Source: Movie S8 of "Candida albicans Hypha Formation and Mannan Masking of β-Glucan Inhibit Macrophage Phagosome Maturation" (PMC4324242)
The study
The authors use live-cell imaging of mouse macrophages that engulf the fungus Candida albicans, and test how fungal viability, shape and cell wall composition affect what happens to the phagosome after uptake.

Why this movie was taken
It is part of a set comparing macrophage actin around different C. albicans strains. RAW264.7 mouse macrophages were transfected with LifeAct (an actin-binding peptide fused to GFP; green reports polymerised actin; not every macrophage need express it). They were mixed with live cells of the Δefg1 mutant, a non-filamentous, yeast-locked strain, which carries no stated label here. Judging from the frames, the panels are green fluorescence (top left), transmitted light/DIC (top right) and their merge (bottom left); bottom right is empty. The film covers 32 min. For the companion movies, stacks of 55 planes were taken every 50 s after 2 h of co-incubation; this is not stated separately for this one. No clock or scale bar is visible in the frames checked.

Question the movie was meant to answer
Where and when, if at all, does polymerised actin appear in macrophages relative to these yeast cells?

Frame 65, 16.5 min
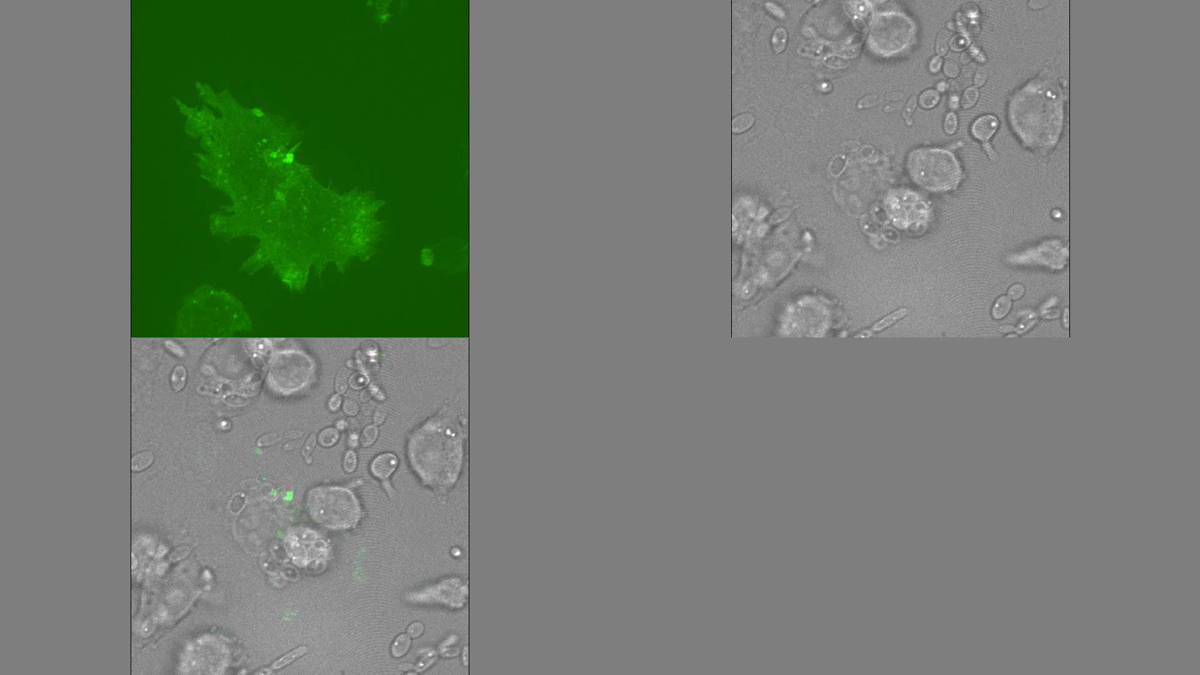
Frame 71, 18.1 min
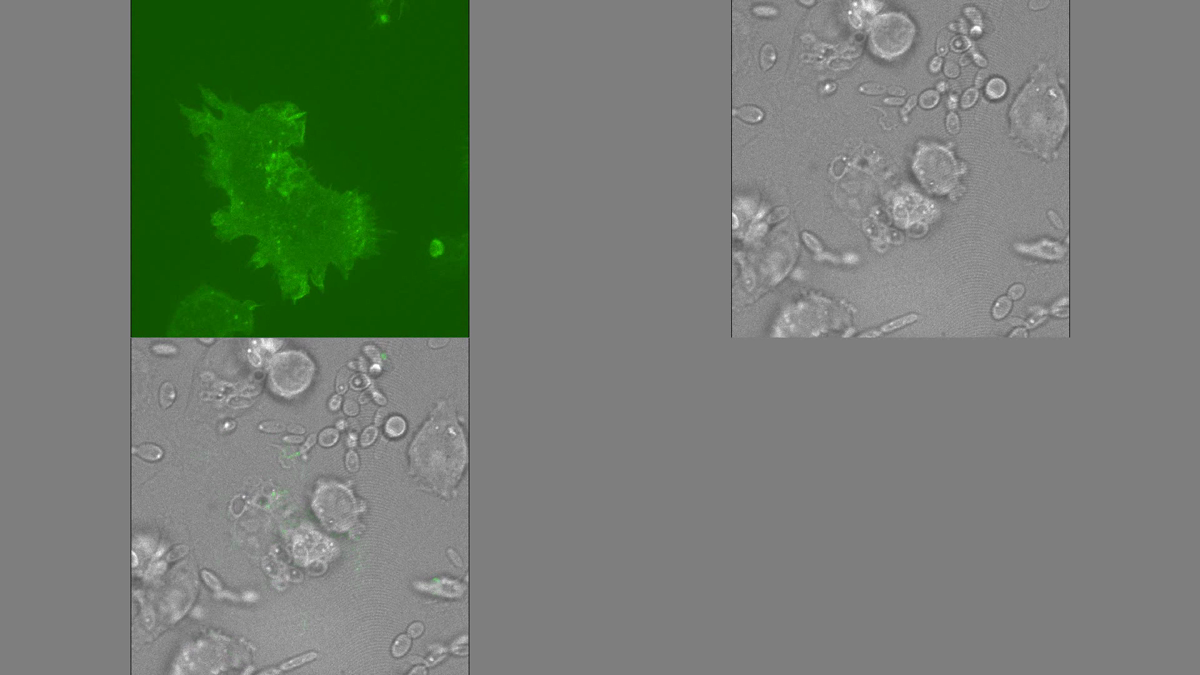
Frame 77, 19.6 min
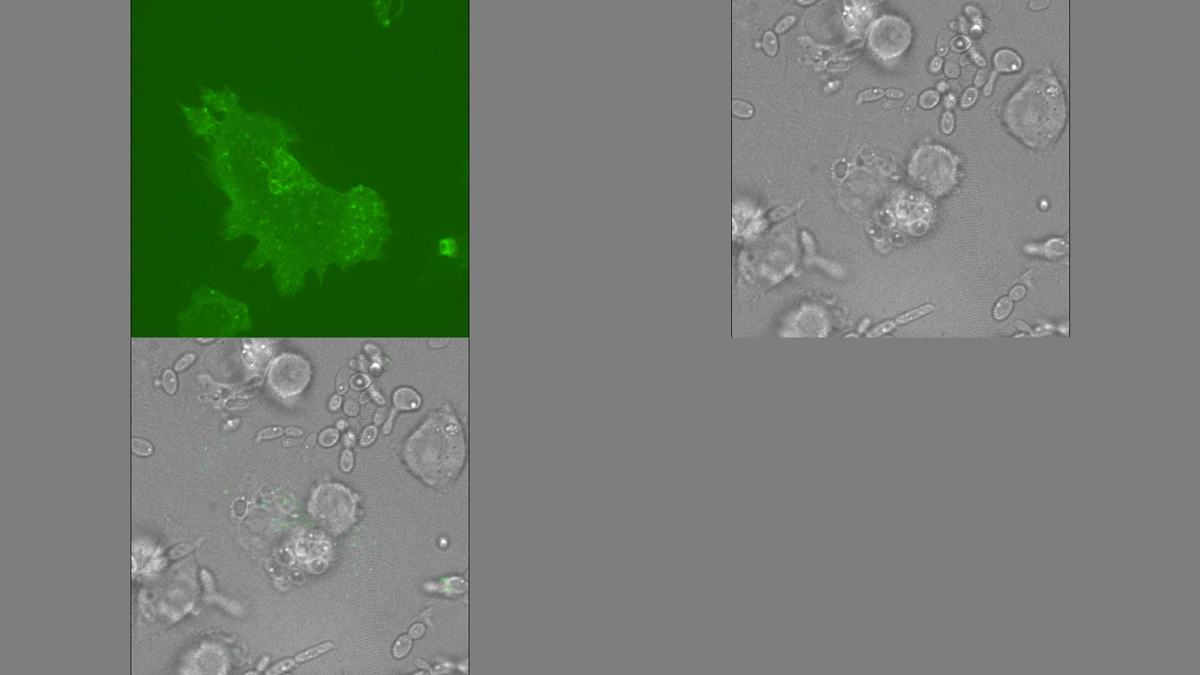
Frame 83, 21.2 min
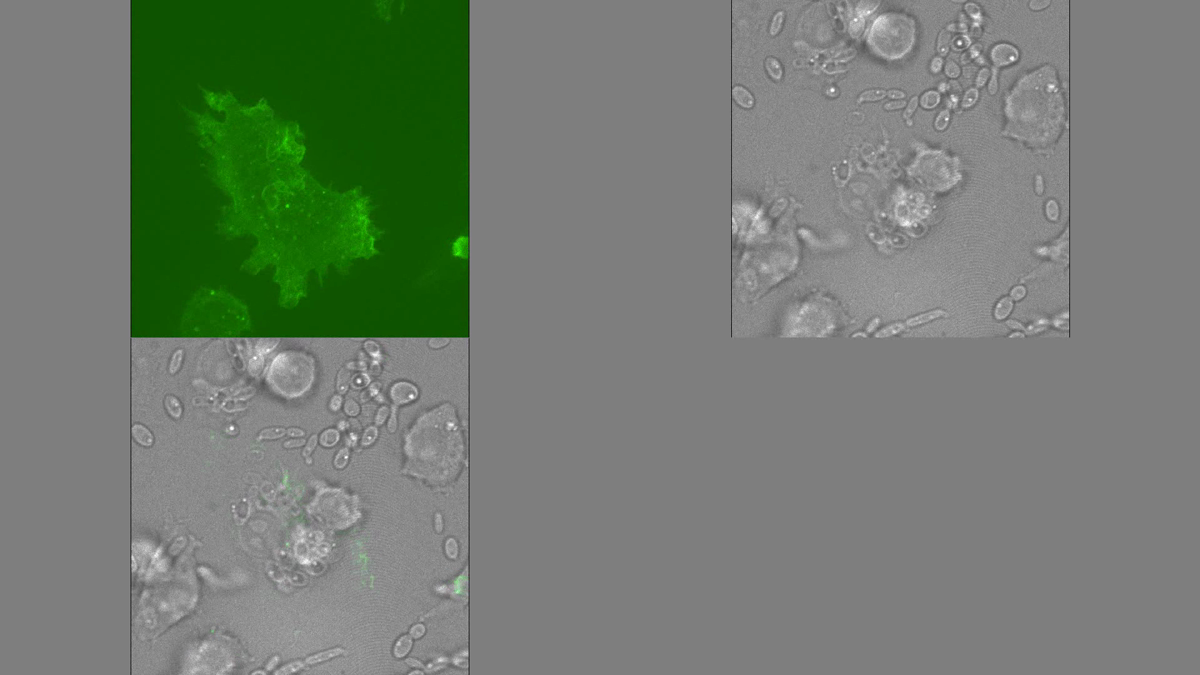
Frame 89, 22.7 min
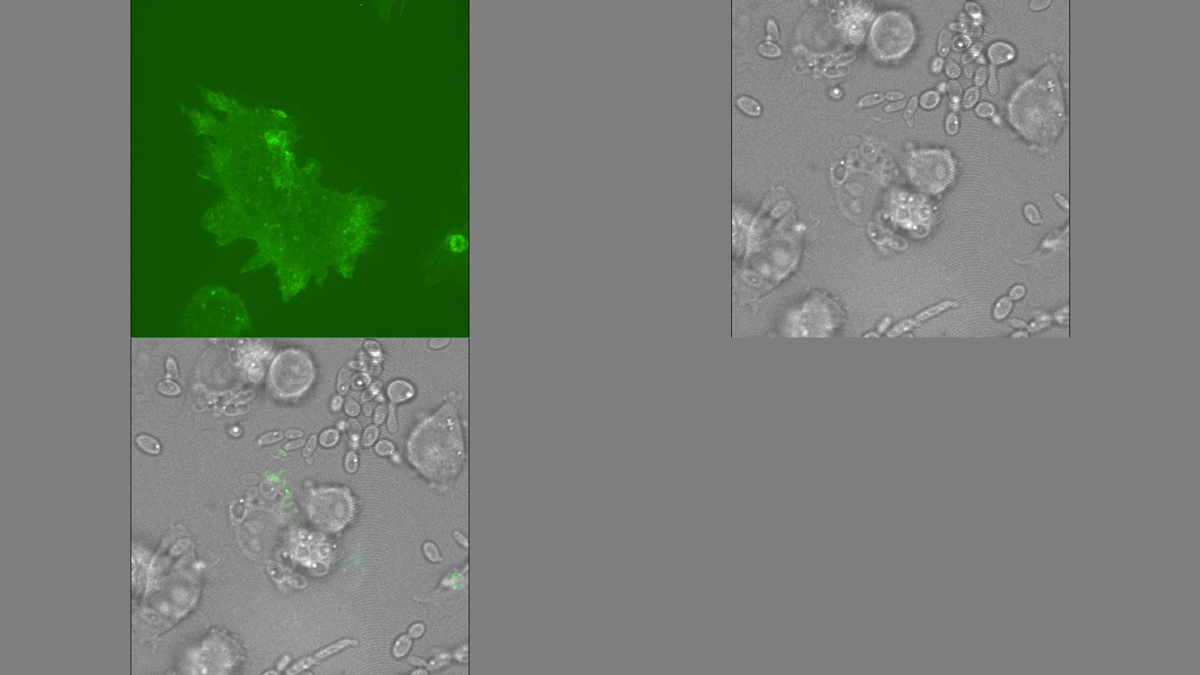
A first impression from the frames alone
A non-filamentous yeast evokes a long-lived actin cuff when uptake stalls at or near the mother-bud neck. Seen: a LifeAct structure forms where the bud projects (15.2 min), appears as two parallel bars, brightens, turns to show a ring with a dark centre (22.7 min), and is lost between 23.0 and 23.5 min. The companion hyphal films show similar bars and rings. Inference: an unfinished cup, not the hyphal programme, may be enough for a durable cuff, with the neck acting as a geometric trap. The unusual points are the roughly 8 min duration and the gain in intensity while the cup does not advance, which suggests reinforcement and not mere delay. The wall beneath the collar is not resolved, and this is one event.

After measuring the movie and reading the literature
Macrophage actin collar lingers at yeast bud neck
In one of two filmed uptakes of budding Candida yeast by the same mouse macrophage, engulfment paused at the narrow neck between mother and bud with an actin ring there for about eight minutes, much as amoebae were already known to do with budded yeast.

Tests the claim needs but lacks: an outside wall stain, and a matched series of budded and unbudded yeast. The long collar is 1 of 2 budded uptakes by one macrophage.

A macrophage eating a budding yeast meets a problem of shape: after covering the mother it reaches a narrow waist with a bud still ahead. At f48 such a yeast lies free; by f54-56 a dimly labelled macrophage covers the mother while the bud projects. A LifeAct collar appears at f59, persists over 17 distinct stacks and is lost by f93, about 8 min on the caption's time scale. It looks like two bars from the side and a ring end-on. Its distance from the bud tip stays mostly 16-20 px from f65 to f87 although yeast and collar move together about 35 px, so the cup is not advancing. The bud shows almost no LifeAct early, whereas a thin cap over the mother was detectable; the bud was probably outside. After f91 it no longer projects and outlines lie inside the cell: uptake probably finished.

Two points weaken the first reader's account. First, strengthening: area and peak grow, but the macrophage body brightens almost twofold too, leaving a net gain near twofold, and the field edge clips the collar from about f81. Second, cause: a second budded yeast, met bud first by the same macrophage, had a collar near the neck for only 2-5 stacks against 14-18 at the same thresholds, with half the peak. And an unbudded-looking yeast on the bright cell kept a growing actin patch for about 14 stacks, though mixed with ruffles. A neck is therefore not sufficient, and perhaps not necessary, for lasting cup actin. Approach direction, or the cell's rounding and later spreading, could decide. The pause at the neck is seen; its cause is untested.

The paper says actin polymerised at engulfment sites of this strain and that it did not elicit the hyphal pattern. Figs 5 and 6 omit the strain; Fig 3 shows it without actin. The bud neck and the duration are not reported. Clarke et al. 2010 already showed amoebae stalling at budded-yeast necks with actin build-up, 4 min arrest and sudden resumption. Maxson et al. 2018 describe stable cuffs on unfinished hyphal phagosomes in RAW cells. My searches found no macrophage bud-neck case, with limited coverage. What is left as new is one well-seen macrophage instance: a new case of a known kind.

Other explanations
1) Macrophage posture or slow cup: cell rounded and lifted at f56-74, collar lost as it spreads at f89-95, brief second collar after spreading. About 30%; can coexist with neck arrest. 2) Phagosome already closed with an actin flash: bud LifeAct near background early while the thin mother cap is detected by the same measure, against; rising bud signal by f85-87, weakly for. About 10%. 3) Local fungal wall signal (the paper shows beta-glucan exposed at bud scars): no test here, about 15% as contributor; hyphal growth itself is not needed in this yeast-locked strain. 4) Attempted severing at the neck: neck-sized hole but no separation seen, under 10%. 5) Artefact: no saturation, stable neighbour, many independent stacks, under 3% for existence; intensity after about f81 is unsafe.

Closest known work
Nearest: PMC3022777 (Clarke et al. 2010, BMC Biol; opened). Dictyostelium with budded S. cerevisiae: F-actin accumulates at the neck, uptake stalls (4 min in one case), then release, severing or resumed uptake. Same: location, stall, sudden actin loss, completion. Left as new: one instance in a mouse macrophage line with C. albicans efg1, about 8 min.
PMC5897098 (Maxson et al. 2018; opened): F-actin cuffs on partly engulfed hyphae in RAW-Dectin1 cells, stable at least 90 min. Differs: long hyphae, no bud neck.
PMC3694848 (Strijbis et al. 2013; opened): F-actin/BTK/Vav1 at yeast cups and hyphal cuffs; no bud-neck arrest in the passages read.
PMC8585483 (abstract only): actin-driven target constriction in macrophages.

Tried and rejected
Duplicate frames as the cause of persistence: 17 distinct stacks remain. Bleaching or gain drift: neighbour constant. Saturation: none. Collar creeping over the bud: gap constant. One threshold driving the lifetime contrast: three thresholds give 14-18 against 2-5 stacks. Automatic patch lifetimes in the bright cell: 27 of 46 tracks last 1 stack, longest 9, but simple thresholding keeps the unbudded-yeast patch for about 14 stacks, so the tracker understates persistence and was not used as support. Other macrophages: budded or chained yeast project from unlabelled cells at lower left for long periods, but without LifeAct; contacts at upper right are not clear uptakes; no extra count gained. S7: the tracker used 9 of about 21 stacks, no lifetime claimed. S6: a lower ring tracked for 44 of 51 stacks, mean 97 to 154, then 89; Fig 5 labels that ring as exit/distension, so it is not an entry-cuff control. S5 viewed on a contact sheet only.

